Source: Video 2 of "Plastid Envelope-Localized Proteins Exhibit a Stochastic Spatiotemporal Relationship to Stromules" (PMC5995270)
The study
Plastids sometimes form thin stroma-filled tubules called stromules. The authors use stable transgenic Arabidopsis lines in which a fluorescent inner-envelope transporter forms discrete patches, and use these patches as landmarks to compare the plastid body with its stromules.

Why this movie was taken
To follow a patch and a stromule over time in living cells. Green is stroma-targeted tpFNR-EGFP. Red is the sugar-phosphate transporter fusion GPT1-mEosFP (named in the caption) after green-to-red photoconversion; it marks envelope patches. Blue is chlorophyll autofluorescence (false colour). Overlaps look blue-green for chloroplasts with labelled stroma and yellow-orange for green plus red; a large red patch can hide the green stroma beneath it. Single-panel confocal time-lapse. Scale bar 10 µm. Frame interval and total duration are not stated and no clock is printed; many frames are repeats. The tissue and exact plant line are not stated for this movie. Chloroplasts can be carried by cytoplasmic streaming.

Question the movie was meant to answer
Where are the patch-bearing and patch-free regions relative to the plastid body and any stromule, and does this arrangement change over time?

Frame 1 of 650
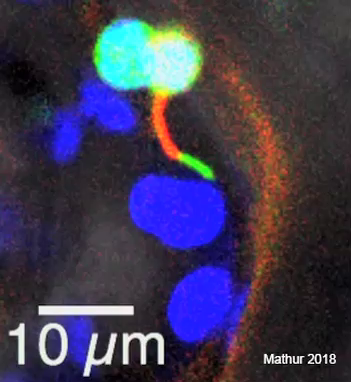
A chloroplast is bounded by two envelope membranes around the stroma, and it can extend both as a thin tubule, the stromule. Known drivers from other work include the cytoskeleton, ER contacts and membrane supply. GPT1 sits in the inner envelope, where it exchanges glucose-6-phosphate for phosphate. In these lines its fusion protein gathers into patches, so the envelope carries a landmark. The movie can therefore test whether a patch stays on the body, enters the stromule or shifts along it.

Here one plastid unit, either a constricted, possibly dividing chloroplast or two pressed together, has extended a stromule roughly 10 µm long from one lobe. tpFNR-EGFP fills both lobes, and chlorophyll stays in the bodies, as expected if thylakoids do not enter the tubule. GPT1-mEosFP is already unevenly distributed: it marks the stromule's base-side stretch, over half its length, and overlaps the lobe it arises from, while the distal tip shows stroma without a detectable patch. Stroma probably runs on beneath the patch, whose signal can mask it. The tip ends beside a neighbouring chloroplast, but this gives no evidence of fusion. That neighbour and others show only chlorophyll, perhaps from weak expression or another cell. One frame cannot show whether the stromule is growing or retracting.

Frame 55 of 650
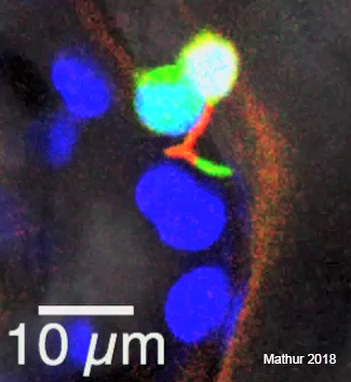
The stromule has started a side branch within its GPT1-marked stretch, probably because that point is anchored while the rest moves. Its gentle bend sharpens into a V, and by now a pointed spur about 2 µm long projects from the vertex, making a Y. The vertex barely shifts, while the stromule-bearing lobe travels about 4 µm and the tip drifts the same way. Simple slack should give a rounded buckle, so a tether to ER or actin is likely, though neither is labelled. The two limbs may have merged near the vertex, or may simply lie side by side.

The envelope pattern survives this reshaping: GPT1-mEosFP covers the spur, and the patch-free tip stays distal and about 4 µm long, giving no sign that the patch spreads into it.

The two lobes swing around together, which suggests attachment without proving they are one plastid. A chlorophyll-free stroma pocket appears beside one lobe, either exposed by rotation or newly expanded.

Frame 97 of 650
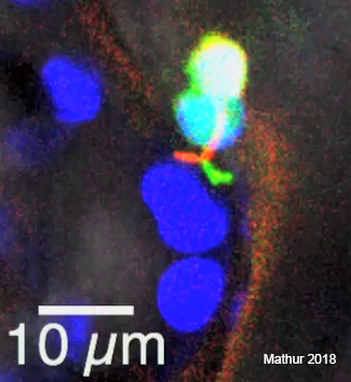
The plastid unit pivots and the stromule adjusts to the new geometry without losing its branch. The companion lobe swings about 5 µm around the stromule-bearing lobe, mostly late in the interval, until it lies over or under the stromule's proximal limb. That limb now shows chlorophyll and stroma signal along it, best read as optical overlap with the lobe rather than thylakoids entering the tubule. Staying in contact through the swing favours attachment, still without proving one plastid. The chlorophyll-free pocket seems to shift as the lobe turns, which favours rotation over new expansion.

The branch junction follows by 1–2 µm, so its anchor is not rigid. The far tip hardly moves, and the patch-free arm kinks between them at a similar contour length, as if the tip were separately held, probably by ER or actin.

GPT1-mEosFP still marks the proximal limb and the spur, about 3 µm long. Its boundary now lies almost at the junction, perhaps because the junction slid along the tubule; there is no spread into the tip.

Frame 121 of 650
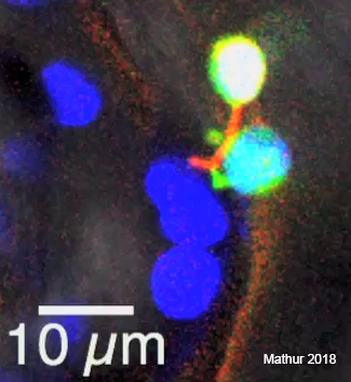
The two chloroplast bodies now come apart, so the single constricted or dividing plastid proposed earlier looks unlikely: they are probably separate plastids that had been pressed together, though a hidden thin stromal bridge cannot be excluded. The companion slides 6–7 µm along and off the proximal limb, probably carried by actin-driven streaming, and a clear gap of about 2–3 µm opens late. The stromule-bearing body moves only about 2 µm.

The uncovered limb lacks chlorophyll, confirming optical overlap. GPT1-mEosFP runs continuously from the body to the junction and still marks the spur. The limb keeps roughly its previous length, so the separation mainly exposes existing tubule.

The patch-free tip ends up as a compact stub of about 2 µm against the companion; it may have folded, retracted or become partly hidden. It still shows no patch. A small stroma-filled bleb also appears at the companion's edge and travels about 3 µm in the same direction while the companion moves nearly 5 µm. It therefore probably belongs to the companion, perhaps as a short protrusion crossing the limb, rather than being a second branch of this stromule; its connection is unresolved.

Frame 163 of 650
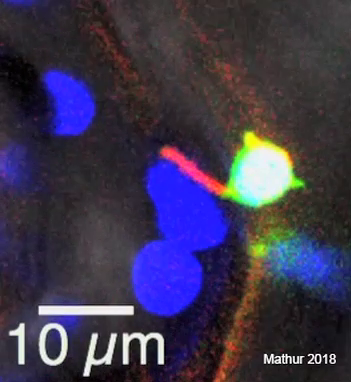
The stromule-bearing chloroplast moves toward its branch junction, and the branched stromule simplifies into one nearly straight tubule. The body travels about 11 µm, probably on actin-driven streaming. Its proximal limb shortens from about 7 µm to nothing while the former spur lengthens from under 3 to nearly 8 µm, its tip advancing about 3 µm beside the neighbouring chloroplast. Total GPT1-marked length falls from about 9–10 to 7.5 µm, so most of the limb probably slid around the bend into the spur and the rest was reabsorbed; retraction of one limb with growth of the other is also possible.

GPT1-mEosFP now marks the tubule out to its tip, while a short stroma-filled base lacks a detectable patch. This reverses the earlier base-to-tip pattern without needing patch spread: the patch-free stub rounds up into a bead at the junction, and the arriving body meets it there, so the bead becomes the base.

The body also forms a GPT1-positive beak and, later, a patch-free stromal spike. The companion sinks out of focus and moves off separately, most likely as the blurred plastid nearby, and the stromal bleb leaves with it. No stromal bridge is seen between the two bodies, which supports independent plastids.

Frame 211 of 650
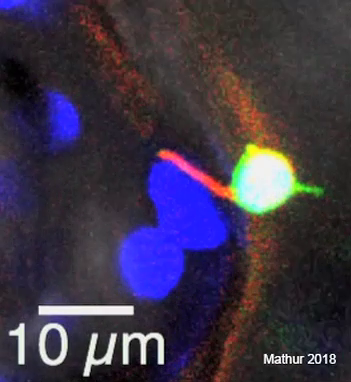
The chloroplast now extends a second stromule from the side facing away from the GPT1-marked one. The stroma-filled spike lengthens from just over 1 to about 3 µm, with a burst after an initial pause and then slower growth. Its tip advances about 2 µm while the body moves less than 1 µm, so this is outgrowth rather than a body leaving an anchored tip behind. In tobacco-relative leaves stromules extend along microtubules, with actin giving anchor points rather than tracks (PMC5815851), so a microtubule or an ER contact probably pulls it; none is labelled here. No GPT1 patch is detectable along it, although it leaves the body at the edge of the GPT1-positive rim. A new stromule can therefore be built from membrane without a detectable patch even beside one.

The older tubule keeps its tip nearly fixed and stays 8–9 µm long. It kinks briefly near its base, then straightens, fitting a held tip and a shifting body. Its patch-free base disappears early and GPT1-mEosFP now reaches the body, probably because that base was absorbed, though patch spread is possible. The GPT1-positive beak shortens while its envelope cap persists.

The out-of-focus plastid, most likely the former companion with its stromal bleb still on its near edge, drifts away and disappears without a visible bridge.

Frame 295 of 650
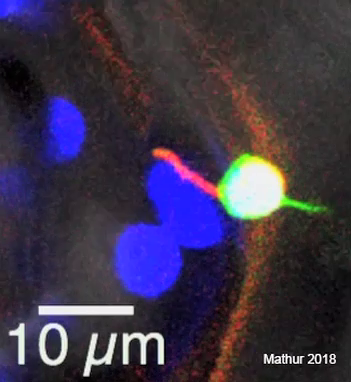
The chloroplast keeps its two stromules on opposite sides, and their patch identities hold as the body shifts. The patch-free stromule lengthens from just over 3 to nearly 5 µm. At first the body moves away while the tip gains little outward distance and swings sideways with it, so this stretch is partly drawn out between body and tip. In the last step, the tip advances about 1 µm with little matching retreat of the body, favouring renewed outgrowth, probably along a microtubule or the ER.

The GPT1-marked tubule takes up the body's approach of about 1 µm by bending rather than clearly retracting. It sags near its base, and later the sharper bend lies near its nearly stationary tip, consistent with slack between a held tip and a moving body.

GPT1-mEosFP still marks that tubule to its tip, and a cap remains on the body near the new stromule's base, yet no patch detectably enters it. The cap's beak flattens to a small stromal corner. This favours retained envelope domains over rapid mixing.

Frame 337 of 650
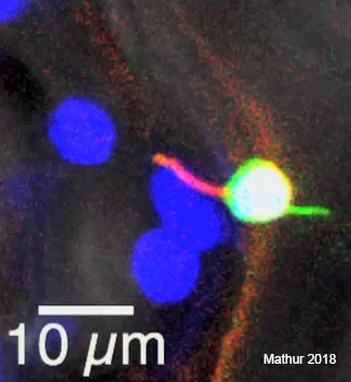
The patch-free stromule stops growing, and the chloroplast then shifts toward its tip. For most of the interval the body stays in place while this stromule only swings slightly, so the earlier outgrowth has paused. In the last step the body moves about 1 µm toward the tip, which advances less than half as far, and the stromule shortens from nearly 5 to about 4 µm. The body probably took up part of a tubule whose tip is held, although whether the stromule pulled the body or actin moved it is unclear.

The GPT1-marked tubule bends more while the body is still, then straightens as the body moves away. Its tip slips only about 0.5 µm, so slack accommodates the shift without obvious growth. Nearby unlabelled chloroplasts move more gradually, by about 0.5–2 µm, and one may also deflect the tubule.

GPT1-mEosFP still marks this tubule and the body's cap, with none detectable in the opposite stromule, even as its base shifts.

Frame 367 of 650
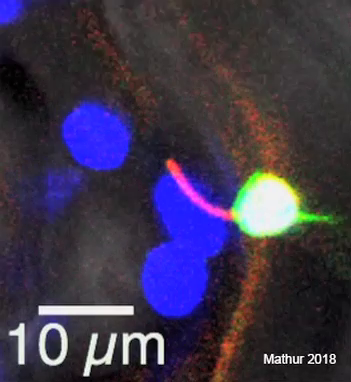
The chloroplast is jostled between its two stromules, and both adjust without losing their envelope identity. The body swings nearly 3 µm sideways in steps, then rebounds by just over 1 µm. Neighbouring unlabelled chloroplasts drift 1–2 µm without rebounding, so the reversal belongs to this plastid, probably through local actin or tether forces.

The GPT1-marked tubule is pulled nearly straight during the swing and may lengthen by up to 1 µm. Its tip slips about 1.5 µm, then holds as the body returns, and the tubule bows again. Its anchor therefore yields or drifts with the cytoplasm, and slack rather than prompt retraction absorbs the rebound.

The patch-free stromule shortens from about 4 to just under 3 µm and only partly recovers. Its base becomes a stroma-filled cone, suggesting that tension draws out the body's envelope there.

GPT1-mEosFP still marks the first tubule and the body's cap beside the cone, with none detectable in the second stromule, so the domains persist even as the base is remodelled.

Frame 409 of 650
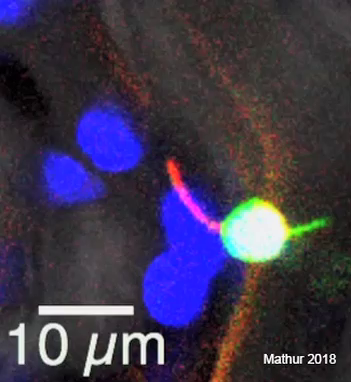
The chloroplast pivots between two held stromule tips, and the patch-free stromule takes up the motion by lengthening and shortening. The body first eases about 1.5 µm toward the GPT1-marked tubule, which takes up the slack as a sharper bend near its base. The body then swings about 3 µm sideways over the last few exposures, and the tubule straightens again. Its tip stays within about 0.2 µm, so here its anchor, probably ER or actin, holds firmly. Neighbouring unlabelled chloroplasts move less, which favours a local pull on this plastid, probably by actin, over bulk cytoplasmic flow.

The patch-free stromule's tip also stays within about 0.5 µm during the slow approach, so the retreating body draws this stromule out from just over 3 to nearly 5 µm. As the body then swings sideways, the stromule changes angle and shortens to nearly 4 µm, its tip shifting less than 1 µm. Its stromal cone shrinks and the body rounds up.

GPT1-mEosFP still marks the first tubule to its tip and caps the body near the second stromule's base, without detectably entering it. Even rapid reorientation does not visibly mix these envelope domains.

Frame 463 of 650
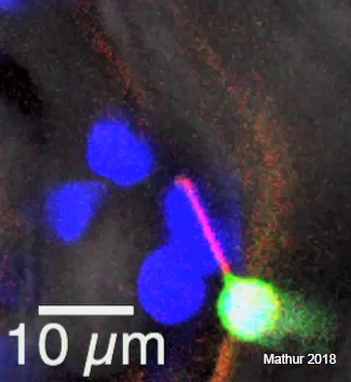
The chloroplast is carried about 11 µm away from the held tip of its GPT1-marked tubule, probably by actin-driven movement, and draws the tubule out like a tether. The tubule first loses its bend, then lengthens from about 9 to 12–13 µm while its tip stays in place. Only after this does the tip slip about 2 µm toward the body, so its anchor probably yields under load. The body keeps going and the tubule still reaches about 14 µm, so the slip gives only passing relief. As the body then rebounds by about 3 µm, the tubule shortens to about 11 µm and stays straight, with a small hook at its tip, consistent with elastic recoil or reabsorption.

The patch-free stromule collapses within one exposure from about 4 µm to a stub of about 1 µm as the body sets off, then becomes a broad stromal bulge and is no longer distinct. It probably retracted, though an out-of-focus, stroma-labelled plastid arriving there could hide part of it.

GPT1-mEosFP still marks the stretched tubule to its tip, while a stromal cone without a detectable patch forms at its base. Membrane may be fed in there, or the patch itself may stretch, as GPT1 patches are reported to do along extending stromules (PMC10726010).

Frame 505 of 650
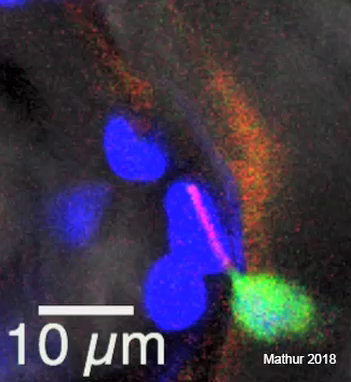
The chloroplast is still pulling on its GPT1-marked tubule, which first stretches and then shortens as the body comes back. The tubule's base moves about 1.5 µm outward and draws it from about 11 to 12 µm, and the tip gives about 1 µm and loses its hook. The base then returns, fastest at the end, and the tubule shortens to just under 10 µm. It stays nearly straight, so this time slack is not stored as a bend. Elastic recoil or reabsorption into the body fits better, although tilt out of the focal plane could hide some length. Neighbouring chloroplasts drift 1–2 µm, so the tip's anchor may be moving with the cytoplasm rather than slipping.

GPT1-mEosFP still marks nearly the whole tubule, leaving only a short stromal neck at the base without a detectable patch. The body abruptly dims and blends into a teardrop profile with the adjacent labelled plastid, probably through defocus and overlap; this is no evidence of fusion. Its GPT1 cap can no longer be resolved, and the patch-free stromule has not reappeared.

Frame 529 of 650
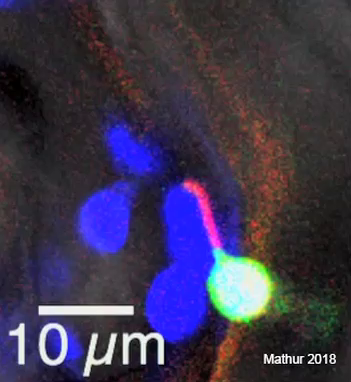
The chloroplast moves toward the held tip of its GPT1-marked tubule, and the tubule takes up the approach by shortening and bending. After an initial pause, the tubule's base returns about 2–2.5 µm, mostly in a late step. The tubule's contour falls from about 10 to 9 µm while its tip shifts less than 1 µm and curls over the neighbouring chloroplast. Released tension probably lets the tubule recoil or feed back into the body, with the remaining slack stored as a hook beside the anchor. Whether actin carries the body back or the tubule helps pull it cannot be told.

The body comes back into focus, as does a nearby unlabelled chloroplast, and separates from the faint stroma-labelled plastid behind it. This supports defocus and overlap, rather than fusion, as the cause of the teardrop.

GPT1-mEosFP still reaches the tip, leaving a stromal neck of about 1 µm without a detectable patch at the base. A GPT1 cap cannot be judged confidently against the bright, overlapping body signals, and no patch-free stromule is resolved.

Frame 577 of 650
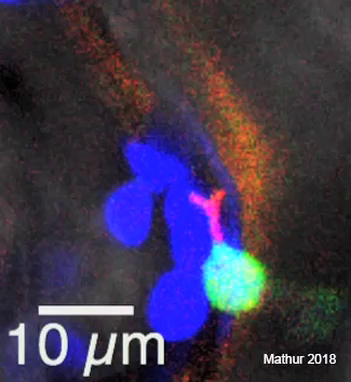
The GPT1-marked tubule branches again, forming a Y at the end of the interval after staying a simple hook for most of it. Two short, blurred arms are first suggested one exposure before the Y is sharp. The body moves about 1 µm toward it over these exposures. The original tip stays within about 1 µm of its place, and the second arm, about 2 µm long, ends near the former bend, while the junction lies closer to the body. As in the first branching, the bend was probably tethered to ER or actin and drawn into a spur. Total GPT1-marked length stays near 8 µm, which favours redistribution of existing tubule over growth, although the focus also changes and may have revealed a hidden arm.

GPT1-mEosFP marks all three limbs, and the stromal neck is no longer distinct, probably absorbed into the approaching body. The domain therefore survives branching; no patch-free stromule is resolved. GPT1 signal over the body itself falls abruptly by over a third in the last exposure while stroma signal does not, most simply because the focal shift moves the patch-bearing face out of plane.

Two unlabelled chloroplasts drift in by about 3 µm and crowd the tip, so they may have jostled the tubule. Their chlorophyll signals overlap, which does not show fusion.

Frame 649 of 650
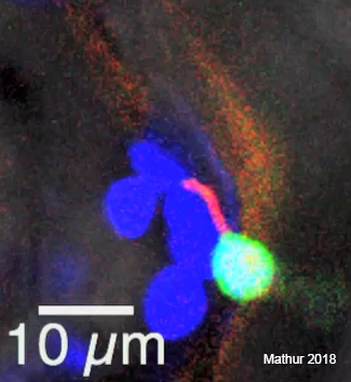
The GPT1-marked stromule first extends its new branch, then abruptly loses it, returning to a single tubule. As the body moves about 2 µm toward the junction, the stem shortens from about 4 to 1.5 µm while the side arm lengthens from 2 to just over 4 µm and the original arm from about 2.5 to 3.5 µm. The side arm then collapses in one step as the body rebounds about 2 µm. A small bump marks its site before the remaining limb smooths into a gently curved tubule of about 7 µm.

Total length rises by only about 1 µm during the extension, so the membrane mostly shifted from stem to both arms as the junction slid toward the body, pulled by ER or the cytoskeleton. The arm's grip then probably released. The total falls from over 9 to 7–8 µm, so its membrane fed back partly into the main tubule and partly into the body. The original tip stays within about 1 µm, so that anchor outlasted the branch's.

GPT1-mEosFP covers all limbs, apart from a brief patch-free stromal cone where the shortened stem meets the body, and then the surviving tubule from body to tip. Branching and its reversal thus leave the patch on the stromule; no patch-free stromule returns.

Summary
A chloroplast can extend its envelope and stroma as a stromule. Here the tubule behaves like a flexible tether between a moving body and a mostly held tip. Microtubules, actin and ER contacts are likely drivers but are unlabelled; in other leaf cells stromules extend along microtubules and anchor on actin (PMC5815851), and transient ER contacts link to extension and retraction (PMC10726010). No clock is given, so times are frame numbers.

At frame 1 a stromule about 10 µm long carries GPT1-mEosFP along its base-side stretch and has a patch-free tip. It branches by frame 55. The two adjoining bodies separate by 121, and the companion then drifts out of focus, so they were probably distinct plastids. By 163 the body has moved about 11 µm and the tubule is nearly straight, with GPT1 out to its tip. From 163 to 295 a second, patch-free stromule grows opposite to nearly 5 µm; it collapses just after 409. Body movement then draws the GPT1-marked tubule from about 9 to 14 µm by 457, and it later shortens. A new branch appears by 577 and is lost by 649, leaving one GPT1-marked tubule of about 7 µm.

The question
The movie answers this partly. GPT1-mEosFP marks the same stromule throughout and also caps part of the body while this can be resolved, whereas other envelope lacks a detectable patch. The arrangement does change: the patch lies base-side with a patch-free tip in frames 1–97, reaches the tip above a patch-free base at 163, and spans body to tip by 211; a short patch-free neck returns at the base around 463–529. The second stromule stays patch-free in frames 211–409, even at the edge of the capped body. So patches can occupy a stromule, but a stromule does not require one. The 163 pattern is best explained by the tubule sliding and the patch-free stub being met by the arriving body, though some patch spread, and all rates, remain unresolved. This is one plastid in one optical plane, and a weak signal could be missed.

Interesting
1. Branches arise at bends (frames 55 and 577), and the later one disappears by 649. This suggests lateral tethers that grip and release. The branching is fairly certain; the tether is a guess, though kinked and branched stromules elsewhere sit at microtubule junctions (PMC5815851) and branching can follow ER tubules (reviewed in PMC10726010). Imaging with ER, actin and microtubule markers, and depolymerising each filament, would test it.

2. The second stromule stays patch-free beside a GPT1-marked cap. Envelope domains may resist mixing, through protein clustering, membrane contacts or a barrier at the base. Confidence is moderate for persistence and low for mechanism; overexpressed plastid-membrane fusions can themselves form large patches (PMC4719081). Photoconverting or bleaching one domain, with native-level expression and a second inner-envelope protein, would test this.

3. The GPT1-marked tubule lengthens from about 9 to 14 µm as the body is pulled away (409–457), then shortens to about 11 µm by 463 and under 10 µm by 505 with little bending. It may act as an elastic or membrane-fed tether; GPT1 patches are reported to stretch along extending stromules (PMC10726010). Confidence is moderate, because tilt could hide length. Fast three-dimensional imaging, optical tweezers on the body, or laser cutting of the tubule to look for recoil would test it.

